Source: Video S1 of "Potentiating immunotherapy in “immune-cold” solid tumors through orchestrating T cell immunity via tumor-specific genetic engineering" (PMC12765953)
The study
The authors build a plasmid, PαCD3&LIGHT, in which a telomerase reverse transcriptase promoter drives two proteins in tumour cells: a membrane-anchored anti-CD3 antibody fragment (CD3 is a T cell surface protein) and the secreted factor LIGHT. They test what it does to T cells.

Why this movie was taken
It is part of a microfluidic assay of contact between T cells and tumour cells. Mouse B16-OVA melanoma cells transfected with PαCD3&LIGHT (green, CFDA-SE dye) sit on a fibronectin-coated channel floor. OT-1 cells, OVA-specific mouse CD8+ T cells (red, CMTMR dye), were added and left to settle for 60 min, then PBS was run through at 5 µL/min for 30 min during confocal imaging. The view is a single 3D Imaris rendering: green surfaces, red spots. Scale bar 100 µm. The printed clock runs from 0:00 to 0:13; its unit and the frame interval are not stated.

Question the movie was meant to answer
How do the OT-1 cells behave relative to the tumour cells during flow?

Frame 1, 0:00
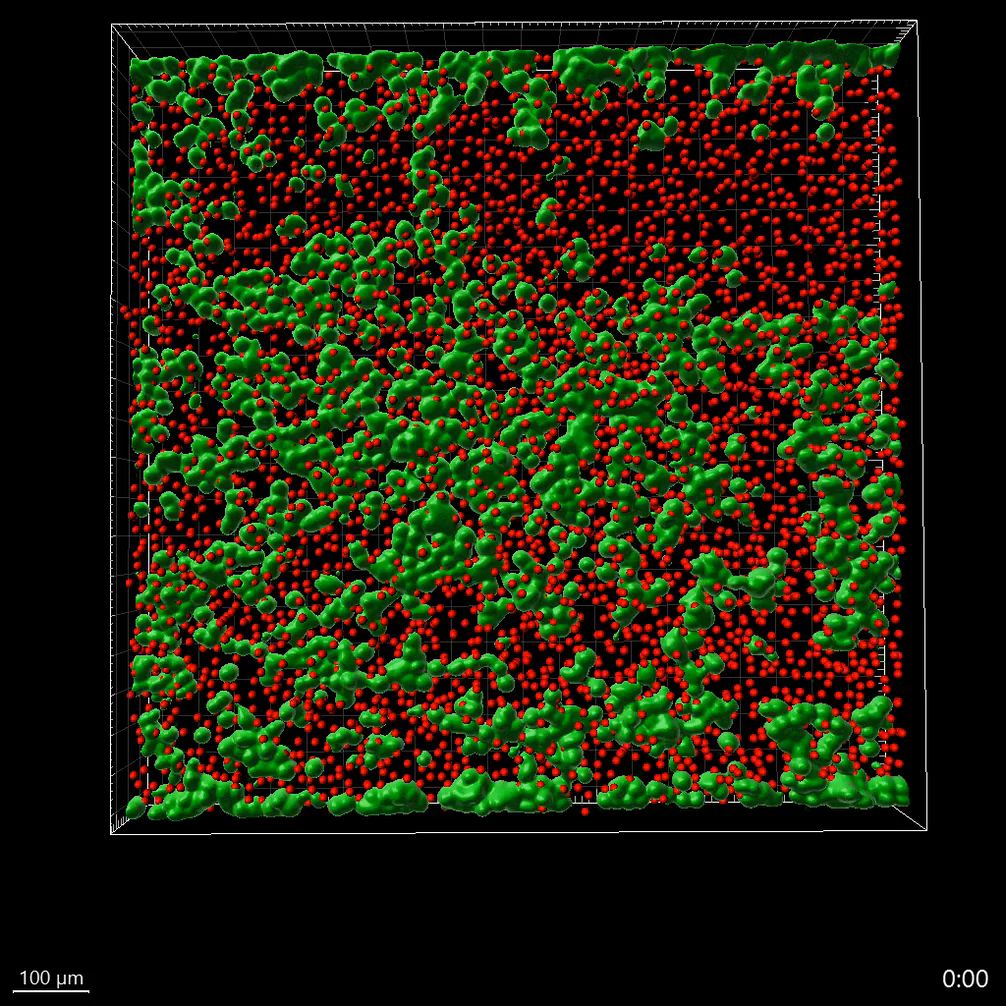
Two cell populations share this channel floor: B16-OVA melanoma cells, spread on fibronectin in branching clusters and sheets, and OT-1 CD8+ T cells that have settled over them for an hour. An OT-1 cell normally recognises its target when its T cell receptor binds an OVA peptide on MHC class I. That signal activates the integrin LFA-1, which grips ICAM-1 and stabilises the contact [PMC6290345]. B16 cells display very little MHC class I at rest [PMC10138588]. If this is the PαCD3&LIGHT condition, as file order suggests, membrane-anchored anti-CD3 would add a tether that seizes the receptor complex directly, without peptide. Secreted LIGHT could costimulate T cells through HVEM. Flow then tests how firmly the cells are held: drag should carry off loosely resting cells and spare anchored ones.

At 0:00 the T cells lie nearly everywhere, but visible T cells are only about a third as dense over tumour surfaces as on the floor between them. Rounded tumour cells may shed settling T cells into the gaps, and T cells beneath or sunk into a tumour surface are hidden, so this is not evidence of avoidance. It does show no enrichment on tumour before flow acts. Overlap in this one view cannot prove contact. T cells on bare floor serve as an internal comparison, although their own integrins may hold some to fibronectin.

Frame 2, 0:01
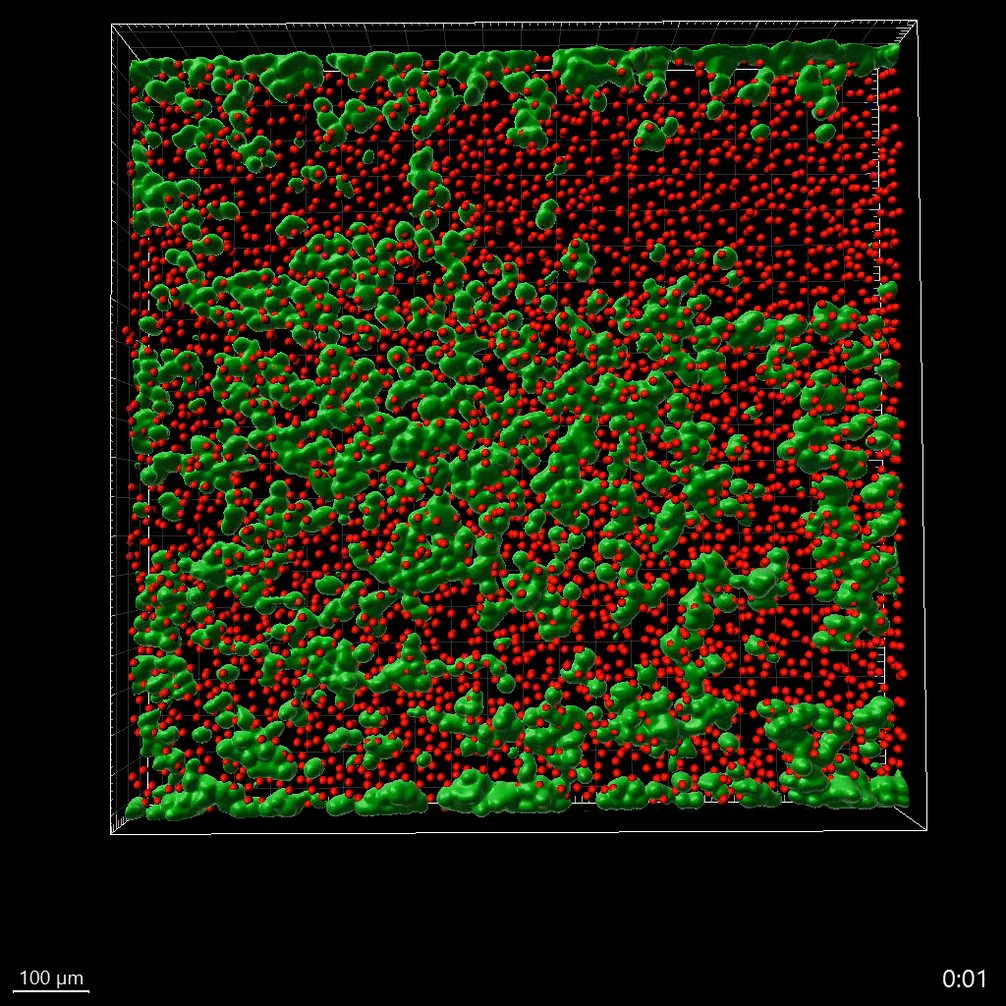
OT-1 cells are already being held, and on both substrates. Slightly more than half of the T cells seen at 0:00 have a T cell within about 3 µm of the same place now, against roughly one in ten expected by chance. The share is the same over melanoma clusters and on the floor, so flow has not sorted tumour-bound cells from cells on fibronectin. The melanoma clusters keep their outlines and positions, as expected of cells gripping fibronectin through integrins, and they give a fixed reference.

The other T cells change place on open floor and tumour alike, with no common direction. Some may be crawling or being nudged by drag, and repeated spot detection could add to the shuffling. The total barely changes, so losses are small or matched by cells arriving from upstream. Since floor cells stay as well as tumour-associated ones, retention cannot be credited to T cell receptor, anti-CD3 or LFA-1 binding on tumour. T cell integrins on fibronectin, or drag too weak near the floor, would also hold them.

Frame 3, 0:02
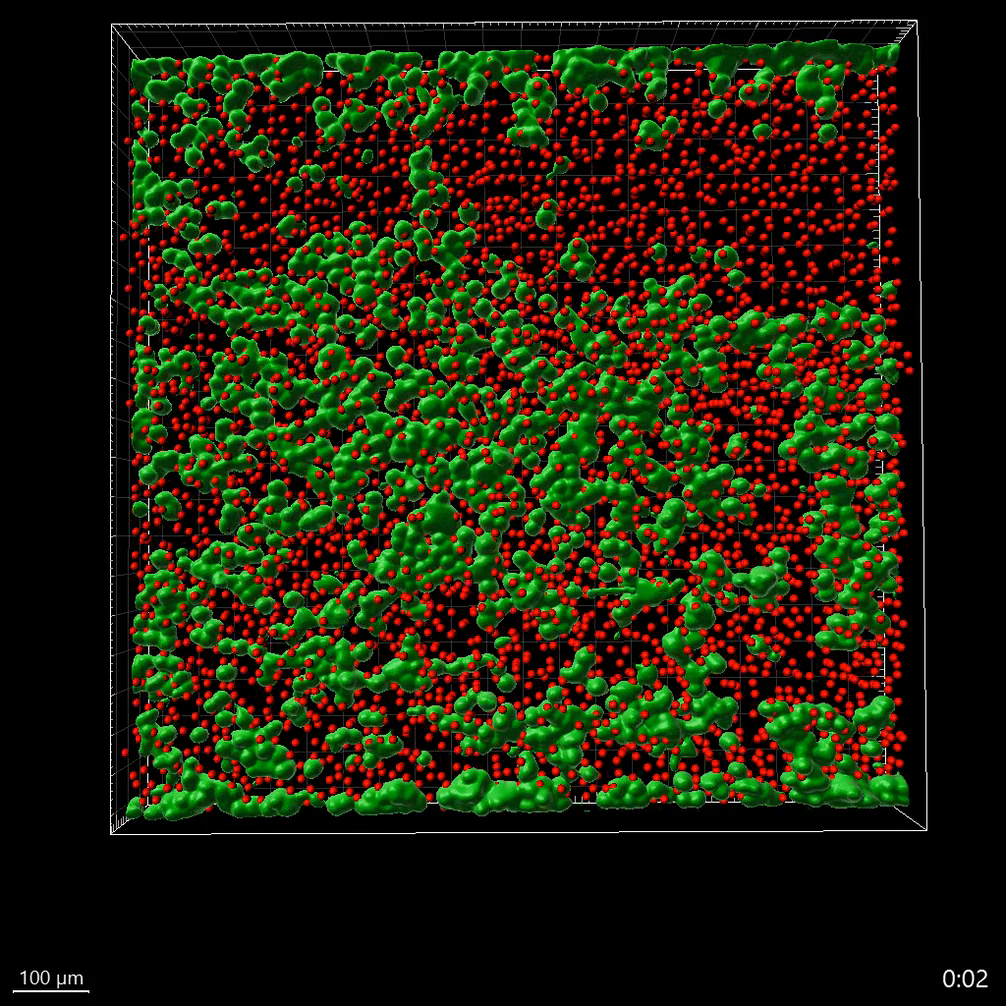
About half of the OT-1 cells hold their places again, and tumour gives no visible advantage: the share that stays is the same over melanoma and on the floor. The clearest single examples are on tumour. Two T cells on an isolated melanoma cluster at the edge of the tumour-poor area, and one on a rounded tumour cell nearby, recur at nearly the same places. Many cells on the open floor recur just as closely, among others that rearrange and leave the floor patchier.

Receptor engagement by peptide-MHC or anti-CD3, with LFA-1 gripping ICAM-1, could produce arrest on tumour. It would not directly stop a T cell on bare floor, where integrins binding fibronectin are the likelier grip. A T cell that met a tumour cell during settling might also carry activated integrins onto the floor, which is a guess. The remaining half move or exchange on both surfaces, so holding is incomplete everywhere. No clear washout follows, and the melanoma clusters remain anchored.

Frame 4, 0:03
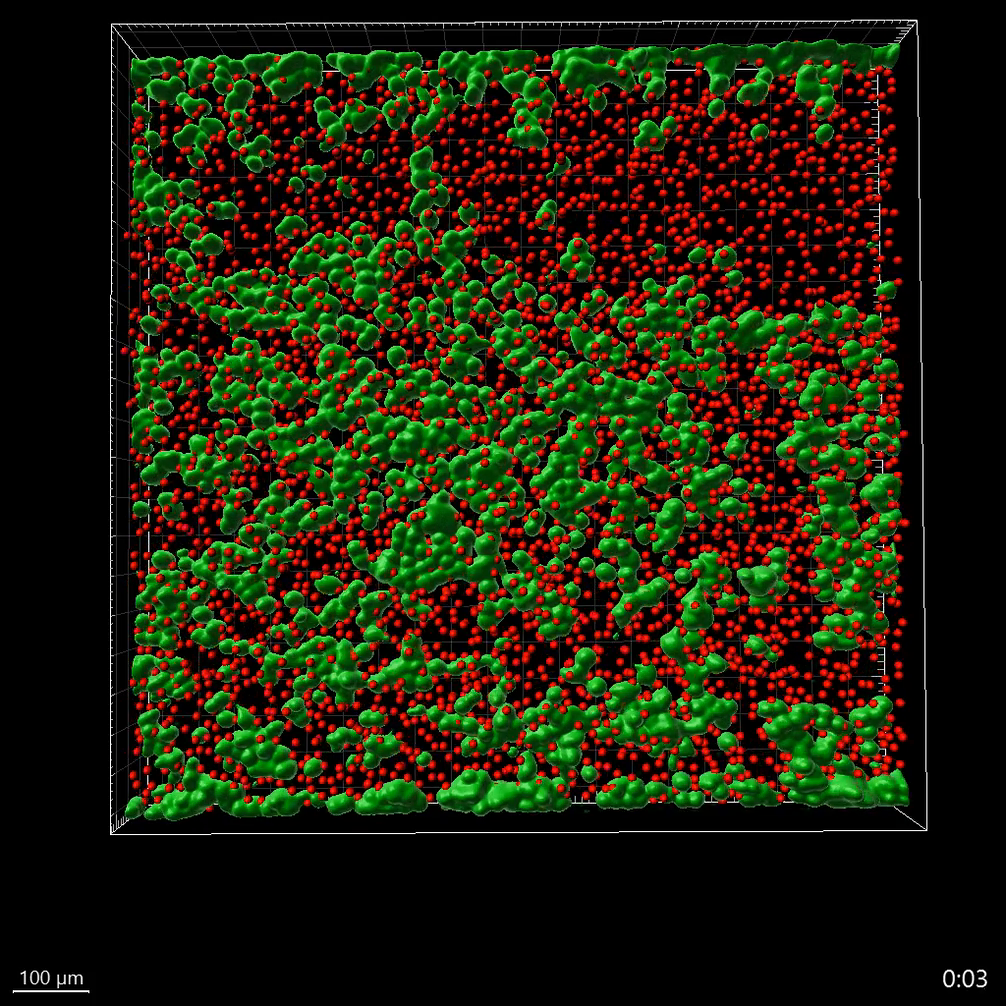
Arrest spreads slightly on both surfaces: between 55 and 60% of OT-1 cells over melanoma and on the floor now keep their places. The pair on the isolated melanoma cluster and the one on the rounded tumour cell beside it hold again, as do several along the neighbouring cluster. They are examples of a field-wide behaviour and are no special set, since the open floor beside them holds as large a share. The remaining floor T cells rearrange without a clear fall in density, so the patchiness at 0:02 has not developed into washout.

The flow medium may matter here. Integrins need Mg²⁺ or Ca²⁺, so if this PBS lacks them, LFA-1 and fibronectin grip should weaken while anti-CD3 binding, if present, should persist. That would predict floor cells letting go first, which is not seen. Either integrins still hold, or drag near the floor is too weak to test them. Other tumour-associated T cells still shift, including on a small tumour cell in the open area. The melanoma layer stays anchored; its minor outline changes are within surface-rendering variation.

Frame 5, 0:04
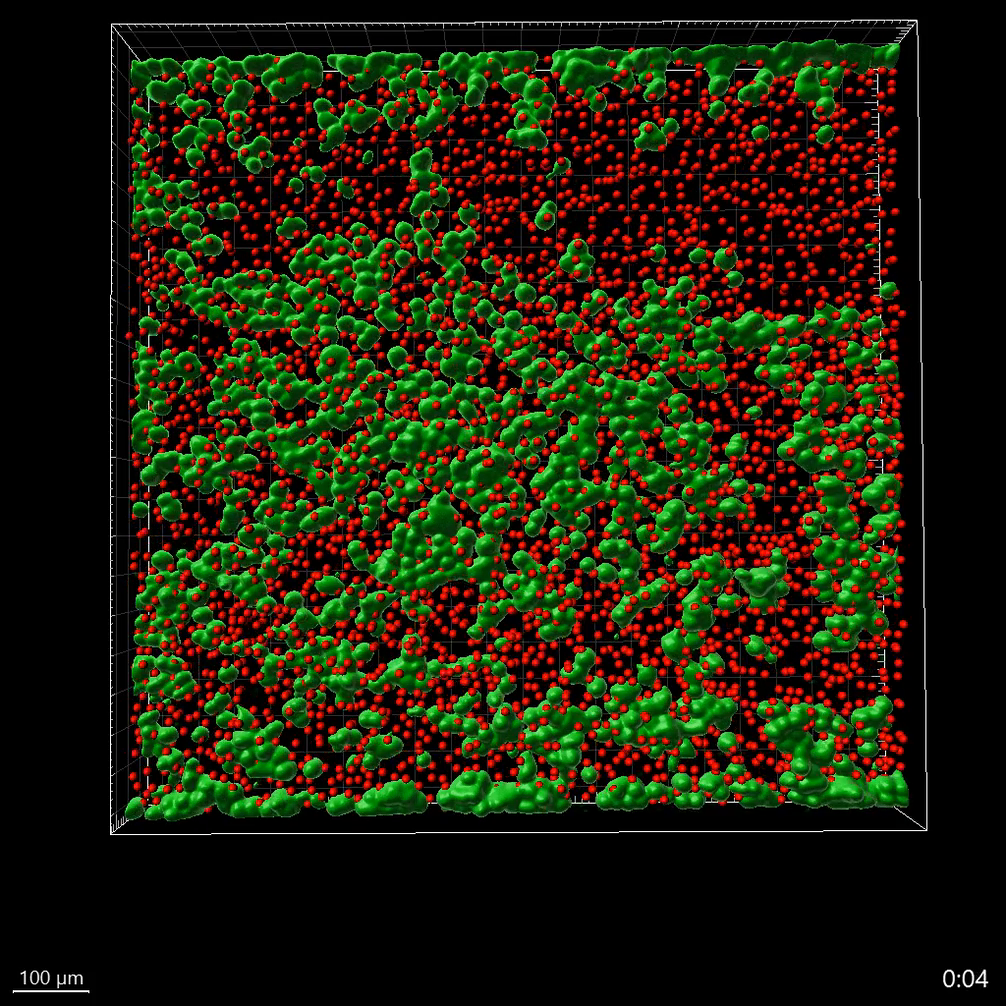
OT-1 cells settle further: about two thirds keep their places over this interval, equally over melanoma and on the floor. The pair on the isolated cluster holds. The T cell position on the rounded melanoma cell shifts by about 8 µm while the tumour cell stays put, so that T cell has slid or crawled across its host, or another has replaced it. It is weaker evidence for a fixed bond than I supposed. The frames cannot separate anti-CD3 from peptide-MHC, and rising arrest on bare floor points to a cause that does not need tumour, such as T cell integrins strengthening on fibronectin or crawling slowing in PBS.

T cells also crowd the gap beside one bulky melanoma cell, while bare patches show nearby. Drag may be collecting loose cells against obstacles, though one interval shows no consistent direction, and crawling could also contribute. If the clock spans the 30 min run, each step is a little over 2 min, so the cells that stay within 3 µm are far slower than T cells crawling several µm per minute elsewhere.

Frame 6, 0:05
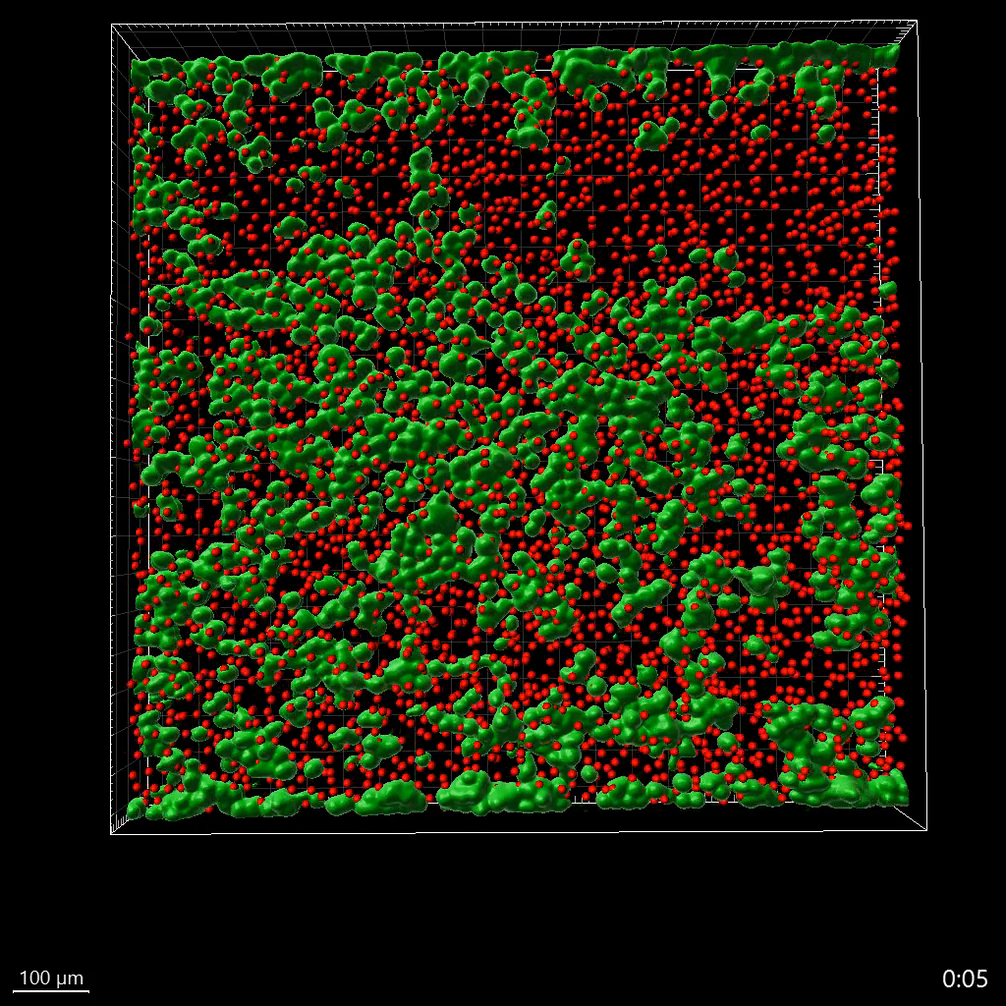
OT-1 cells turn over locally while about two thirds stay fixed, again in equal shares on melanoma and floor, so holding varies from cell to cell on both surfaces. The T cells that crowded the gap beside the bulky melanoma cell have dispersed, leaving the floor there patchy. My suggestion that drag was collecting loose cells against that obstacle is therefore weakened; a transient cluster formed by crawling or exchange fits as well.

On an elongated melanoma cell nearby, one T cell keeps its place while the others are gone from its surface. Those others were absent at 0:03 too, so they were brief visitors. Single T cells on several neighbouring clusters barely move. Cells sharing one tumour cell probably differ in how many receptors or LFA-1 bonds they have engaged, or some were merely resting on top. Spot detection could also miss a cell.

The visible T cell total dips by about 3%, too little to call washout, and the melanoma layer stays anchored.

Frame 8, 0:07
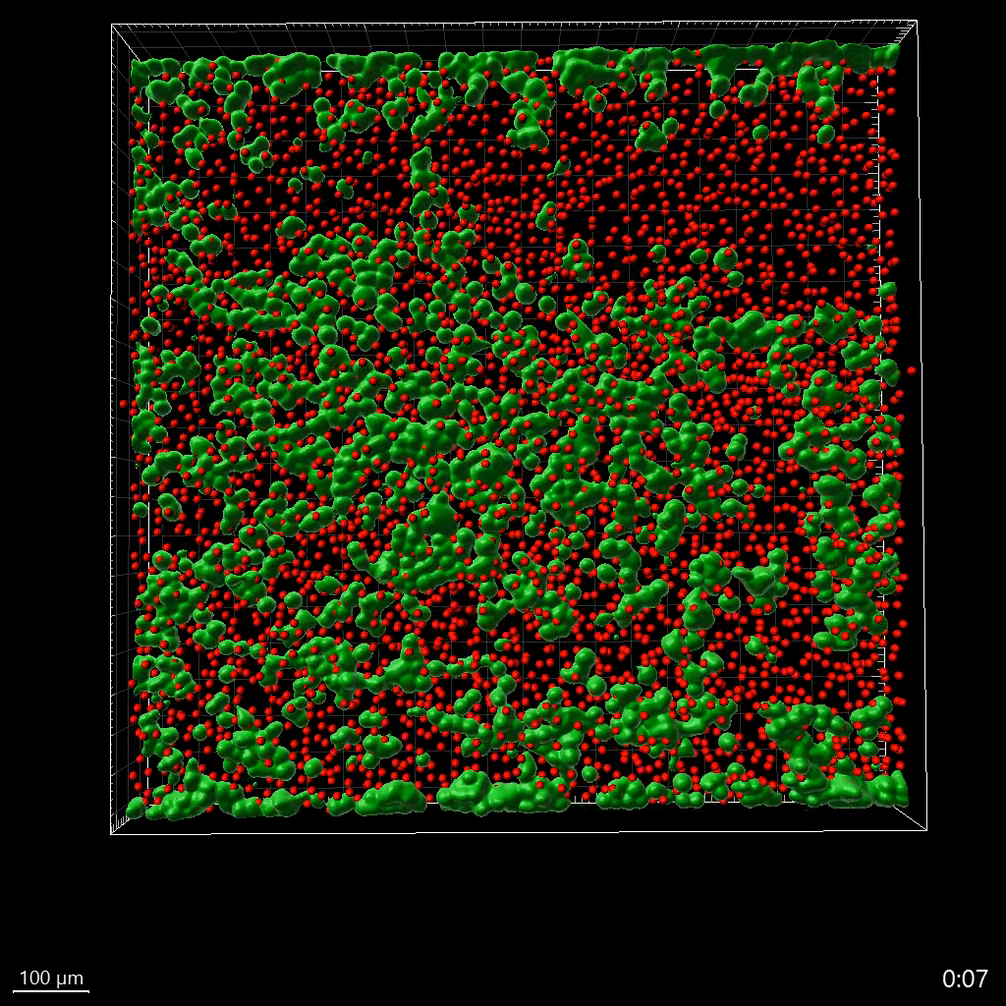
OT-1 cells are now mostly arrested: about three quarters keep their places at each step, on melanoma and floor alike. Against that stability, T cells in the pocket between the long melanoma cluster and its neighbours become denser in the second step, from about 25 to 36 cells in its upper part. Just beyond it, bare floor persists. Drag could be delivering loose cells into this pocket, or crawling cells could be meeting there, and no common direction separates these. The crowd at 0:04 was transient, and ten cells more is a small change.

A T cell on the bulky melanoma mass in the middle of the layer stays through both steps. Such a contact fits receptor-integrin adhesion, with anti-CD3 a possible added tether, but the equally steady floor cells show that arrest does not depend on tumour. T cells on other clusters still exchange.

An oval melanoma cell near the pocket shows a slightly longer outline in both later frames. A T cell leaves its flank at the same time, so uncovering explains this better than spreading. The layer otherwise remains anchored.

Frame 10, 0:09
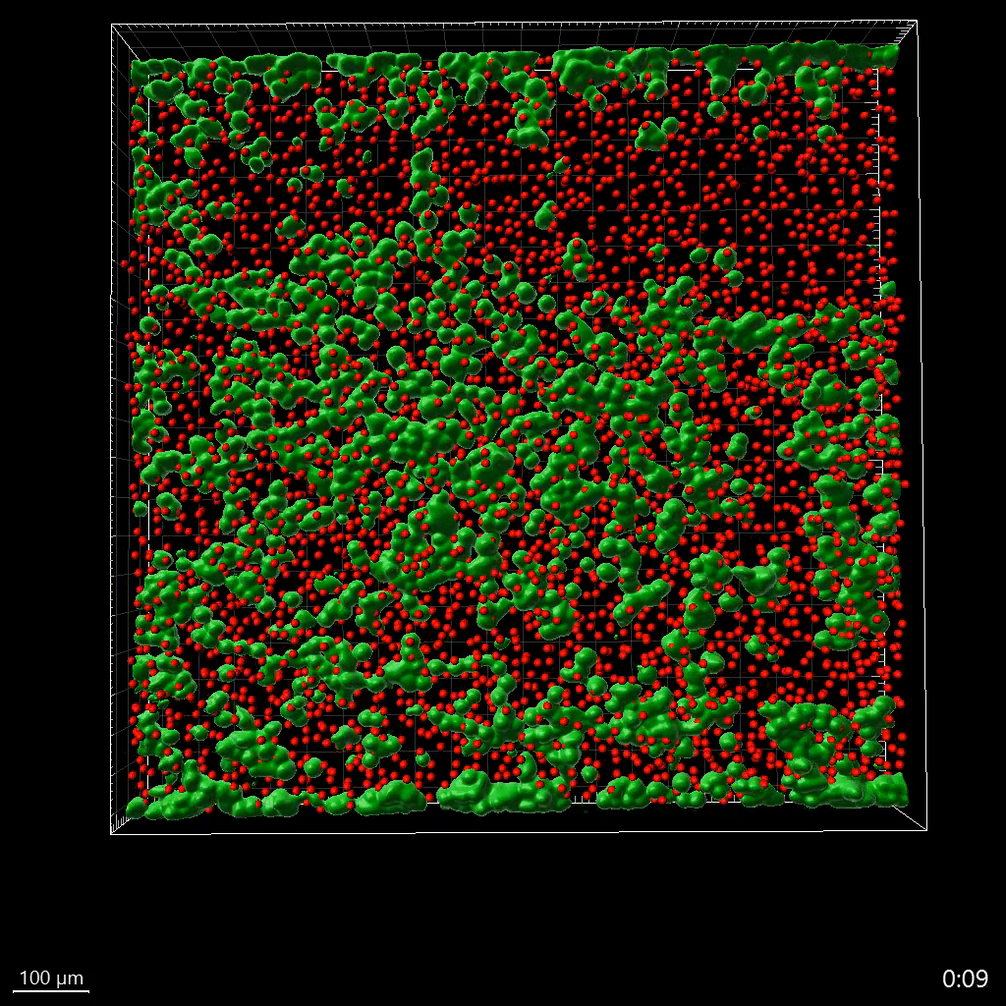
OT-1 cells clear much of the crowded pocket beside the long melanoma cluster, so the pocket behaves as a transient gathering place. Its upper part falls from about 36 T cells to 25 in the first step and 28 in the second. Loose T cells probably crawled away or were released by drag, with no shared direction to decide. As at 0:04, this crowd did not last, which weakens lasting capture by the surrounding tumour.

Most other T cells stay. About 70% keep their places at each step, in the same proportion over melanoma and on the floor, slightly fewer than in the last two steps. T cells persist on the isolated cluster, the rounded melanoma cell and the bulky mass. Receptor and integrin bonds could sustain these contacts, with anti-CD3 as a possible contributor, but floor cells need another grip, probably their own integrins on fibronectin. Selective washout is not seen.

The small tumour-dye-positive object in the pocket, present there since the start and partly covered by T cells at 0:07, is uncovered again as they disperse. It is a small tumour cell or fragment and no sign of killing. Melanoma clusters stay anchored.

